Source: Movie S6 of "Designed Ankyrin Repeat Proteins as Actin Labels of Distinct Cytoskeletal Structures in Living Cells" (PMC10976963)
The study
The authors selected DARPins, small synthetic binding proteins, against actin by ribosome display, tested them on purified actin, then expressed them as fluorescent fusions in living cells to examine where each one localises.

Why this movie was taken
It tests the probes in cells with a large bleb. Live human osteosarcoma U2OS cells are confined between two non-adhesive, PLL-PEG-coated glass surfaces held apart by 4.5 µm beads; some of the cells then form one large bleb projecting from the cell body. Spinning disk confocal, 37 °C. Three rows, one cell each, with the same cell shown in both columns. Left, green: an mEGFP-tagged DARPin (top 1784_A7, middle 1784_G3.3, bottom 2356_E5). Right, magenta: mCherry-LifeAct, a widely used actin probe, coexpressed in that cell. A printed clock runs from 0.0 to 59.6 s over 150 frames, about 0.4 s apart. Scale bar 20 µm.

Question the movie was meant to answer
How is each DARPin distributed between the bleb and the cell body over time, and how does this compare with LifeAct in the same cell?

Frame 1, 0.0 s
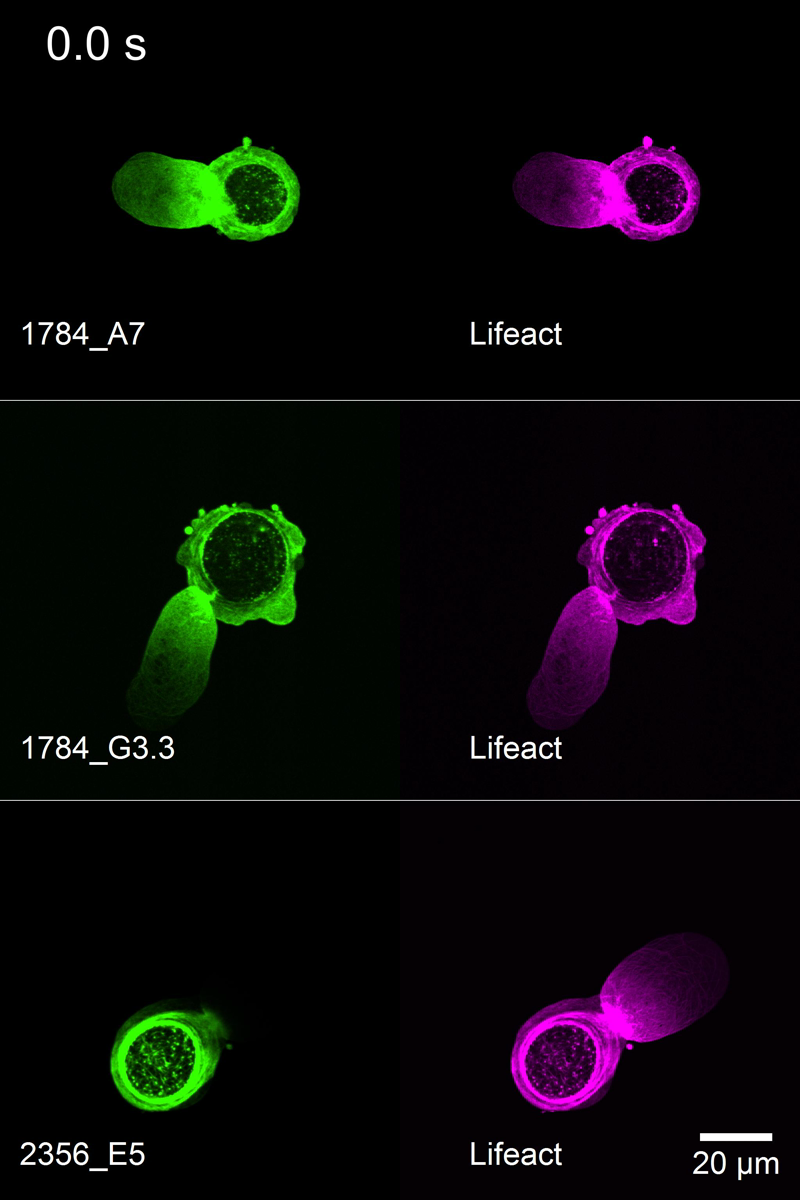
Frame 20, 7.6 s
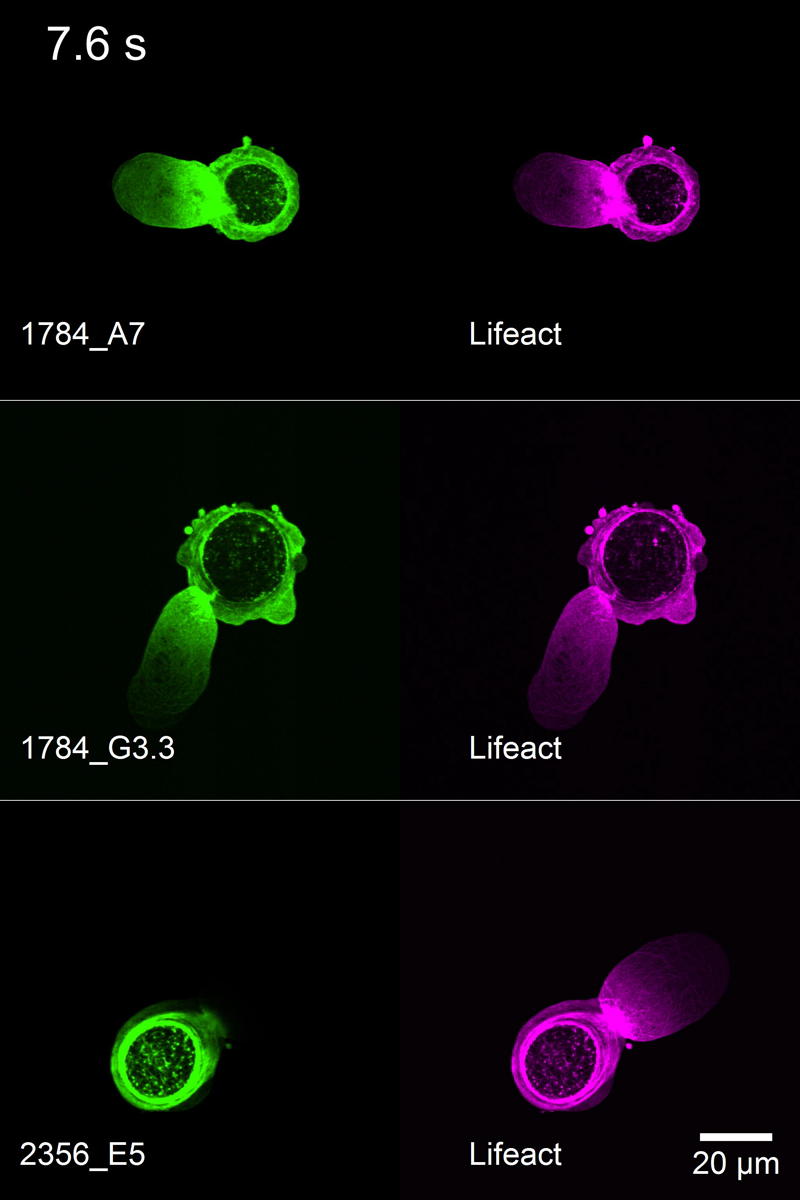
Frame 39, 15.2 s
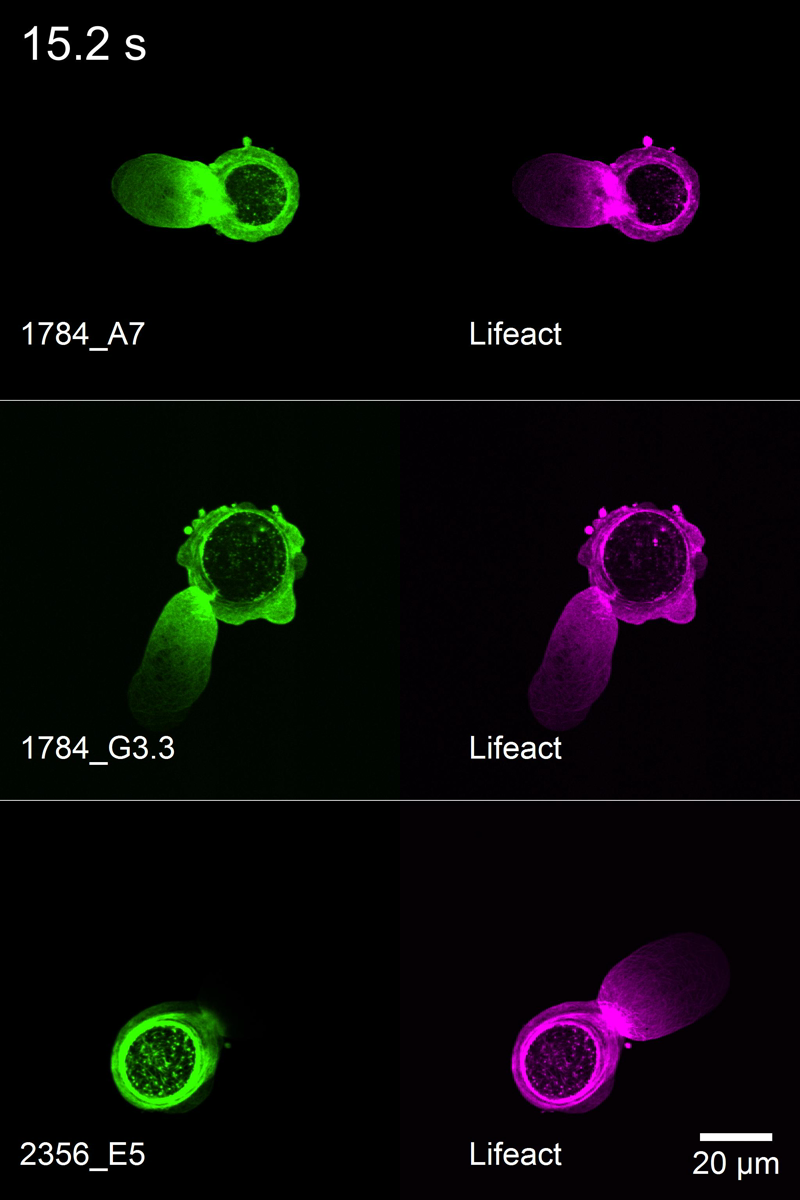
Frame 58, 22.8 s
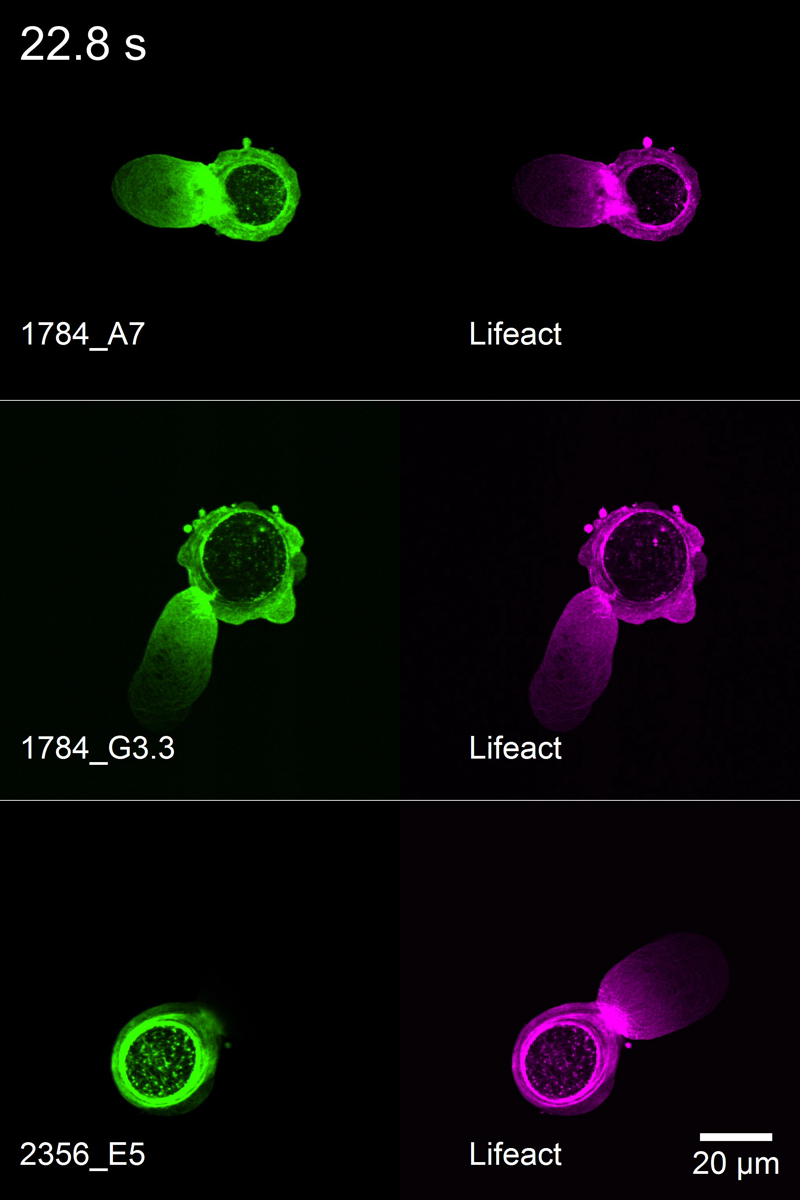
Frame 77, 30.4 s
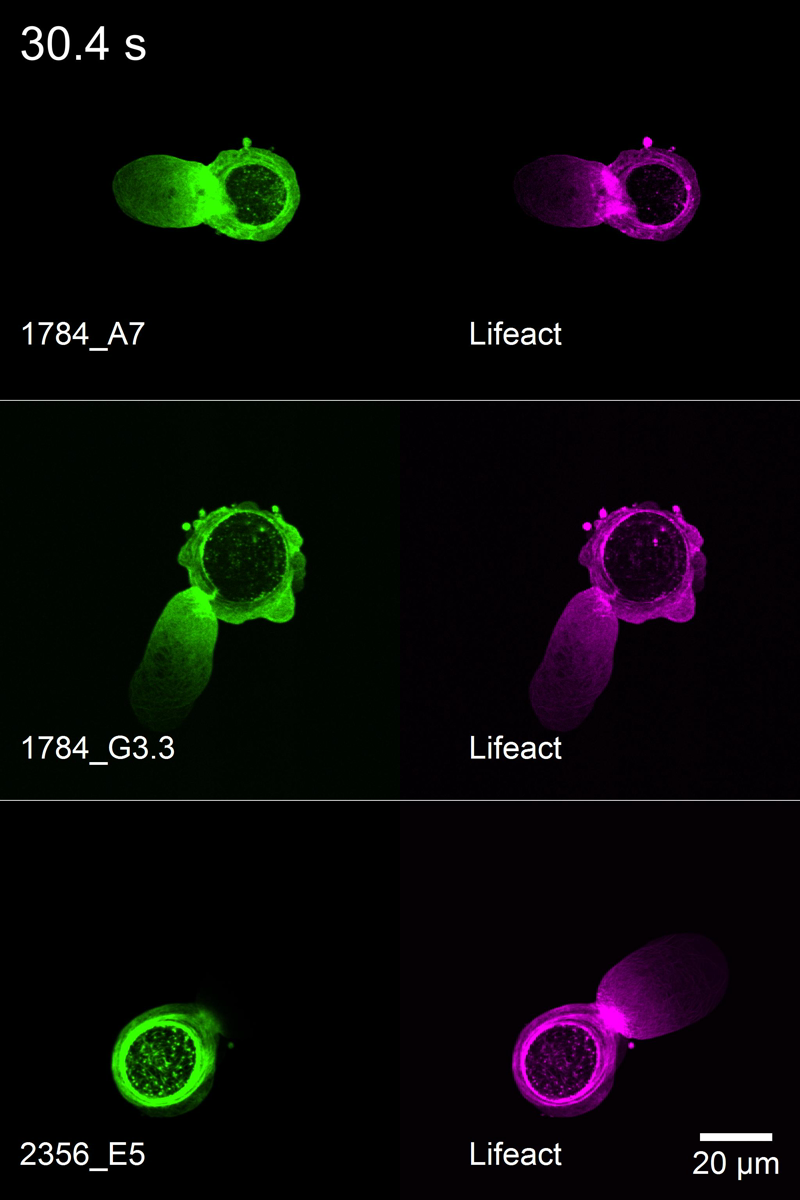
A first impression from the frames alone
Slow binding plus rearward flow may not be enough to exclude 2356_E5: bleb cortex seems to have time to load. Seen: body crescents regain 2356_E5 in about 40-60 s. The bleb is roughly 30 µm long by the scale bar, and its texture moves at about 13 µm/min, so material from near the tip needs of order two minutes to reach the neck. If free probe and binding rate were the same everywhere, cortex reaching the neck should be labelled, yet the neck is weak. Inference: either bleb filaments turn over much faster than the texture travels, or free 2356_E5 is depleted in the bleb, or bleb actin binds it less well. Recovery in the body could also come from membrane settling back onto old labelled cortex, with no new loading. This weakens the simplest explanation given in the notes.

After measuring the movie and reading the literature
Slow actin probe is scarce in flowing bleb
In the one cell filmed with the slow-binding probe 2356_E5, bleb actin that had flowed for about two minutes carried roughly 9 to 18 times less probe per actin signal than cortex made seconds earlier on the same cell, which slow binding alone explains poorly; loss of free probe from the bleb by the flow itself would explain it but was not tested.

The tests that would settle this (stopping flow, FRAP or actin photoactivation in the bleb, raw data) cannot be run on this movie, and everything about E5 timing comes from one cell of one.

The first reader noted that actin in the E5 cell's large bleb seems old enough to be labelled, yet is not. That holds. Actin texture moves toward the neck at about 13-14 um/min, slowing near the neck, so crossing from 32 to 5 um takes about two minutes, six times the 19.5 s FRAP half-time reported for lamellipodia. At 5 um from the neck E5 per LifeAct is 2.5% of the mature rim, at most about 8% if up to 10 grey levels are hidden by the display floor.

The same cell gives a control. Margin cortex exposed for under 6 s already has E5 at 0.62 of LifeAct, 9-18 times the bleb value after normalising, where outside glow is near zero. Old cortex left in these crescents is not excluded. The reader's regain in 40-60 s is overstated: actin itself grows back, and corrected half-times are 51-79 s in four sectors and 176 s in a fifth. In the clearest sector the edge barely moves, so settling membrane is not the whole cause there.

Slow binding with uniform free probe predicts 0.63 of full label, or 0.14 with 5 s actin lifetime. Combining the slower crescent rate with 5-10 s lifetimes gives 0.046-0.081, which reaches the upper bounds, so this version is unlikely rather than excluded. Flow in a dead-end compartment can also remove the probe: bound E5 leaves and only free E5 returns. Such a model fits, but with four adjustable quantities. If right, the reader's option of depleted free E5 is a consequence of flow, not an alternative to it.

The neighbouring cells split one for, one against. G3.3, which exchanges in 1.5 s, still has a 22-37 um gradient against LifeAct, which lag cannot make. A7, also fast, rises toward the tip relative to LifeAct. Faster turnover or weaker binding in the bleb remain open.

The paper reports the exclusion (Fig. 7c-d, five cells) and the general cause, including that slow probes are carried with the actin. Convective depletion of tight actin binders is known (PMC7688639), and rearward transport in stable blebs is modelled for myosin (PMC4328143). What is left is the timing comparison in one cell; the pump is an inference.

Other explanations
1. Kinetic lag with uniform free probe (simplest reading of the paper): about 10%. For: corrected crescent loading is slower than FRAP, and with it a 5-10 s actin lifetime predicts 0.046-0.081, inside the clipped-floor range 0.04-0.08. Against: FRAP loading overshoots even at 5 s lifetime; newborn margin already has E5.
2. Very fast filament turnover in the bleb: about 15% as main, 30% as contributor. For: width-integrated LifeAct rises about 9-fold from 30 to 6 um at near constant speed, implying assembly along the whole bleb and young actin. Against: kymograph streaks last tens of seconds, but texture is not filament lifetime, so this is weak.
3. Bleb actin binds E5 less well (conformation or competition, cf. PMC7688639): about 20%. For: not tested here. Against, indirectly: newborn margin and arrested lamellipodia (Fig. 6) carry E5, but those are different actin.
4. Clipping, halo, bleaching: under 5% for the neck deficit; explains the exact zero at the tip. Body E5 falls only 6% in 60 s.
5. Crescent E5 is remnant old cortex or out-of-plane body, which would remove the internal control: about 20% contributes. The glow control excludes lateral glow only.
6. Barrier to entry at the neck: under 5%; LifeAct enters.

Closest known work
Nearest: PMC7688639 (opened, passages): tight, slowly exchanging actin binders are depleted from dynamic networks by slow turnover and convective flow; filament conformation also biases binding. Same idea; no bleb, no transit-time comparison in the passages read. PMC10976963 (source, opened): same exclusion and general flow/kinetic cause. PMC4328143 (opened, passages): stable blebs where cortical flow carries actin and myosin rearward against turnover and diffusion, with net polymerisation at the front; same physics, not a probe. PMC8253594 (opened, passages): fast apparent turnover at leader-bleb necks, composite with LifeAct binding. PMC12684325 (opened, passages): probes differ at leading edges, no bleb. The source's refs 19 and 21 on biased probe distribution were not found by search and not read. Left as new: the two-minute transit set against binding time and newborn margin in one cell.

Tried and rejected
Constant 40-60 s 'recovery': shrank after correcting for LifeAct rise and bleaching. First newborn-pixel mask returned none; redone. Bleb region means of a check carry a constant offset of 2-3 from non-cell pixels and were not used; its width-integrated LifeAct shares the mask and is approximate. First A7/G3.3 flow values (8.3 and 0) were one-pixel quantised; longer lags give about 4-6 and 3-4 um/min. JLY movie S5 already has a bright edge at its first frame, and edge E5 falls 90 to 82 in 60 s: it gives no filling time and does not show filling. Fall of bleb E5 in time (2.41 to 0.74 at 7 um) not interpreted because of clipping. An earlier wording of mine, '10 to 50 times less than predicted', was not supported: the shortfall against the lag model is about 2 to 25 fold depending on turnover and display offset.

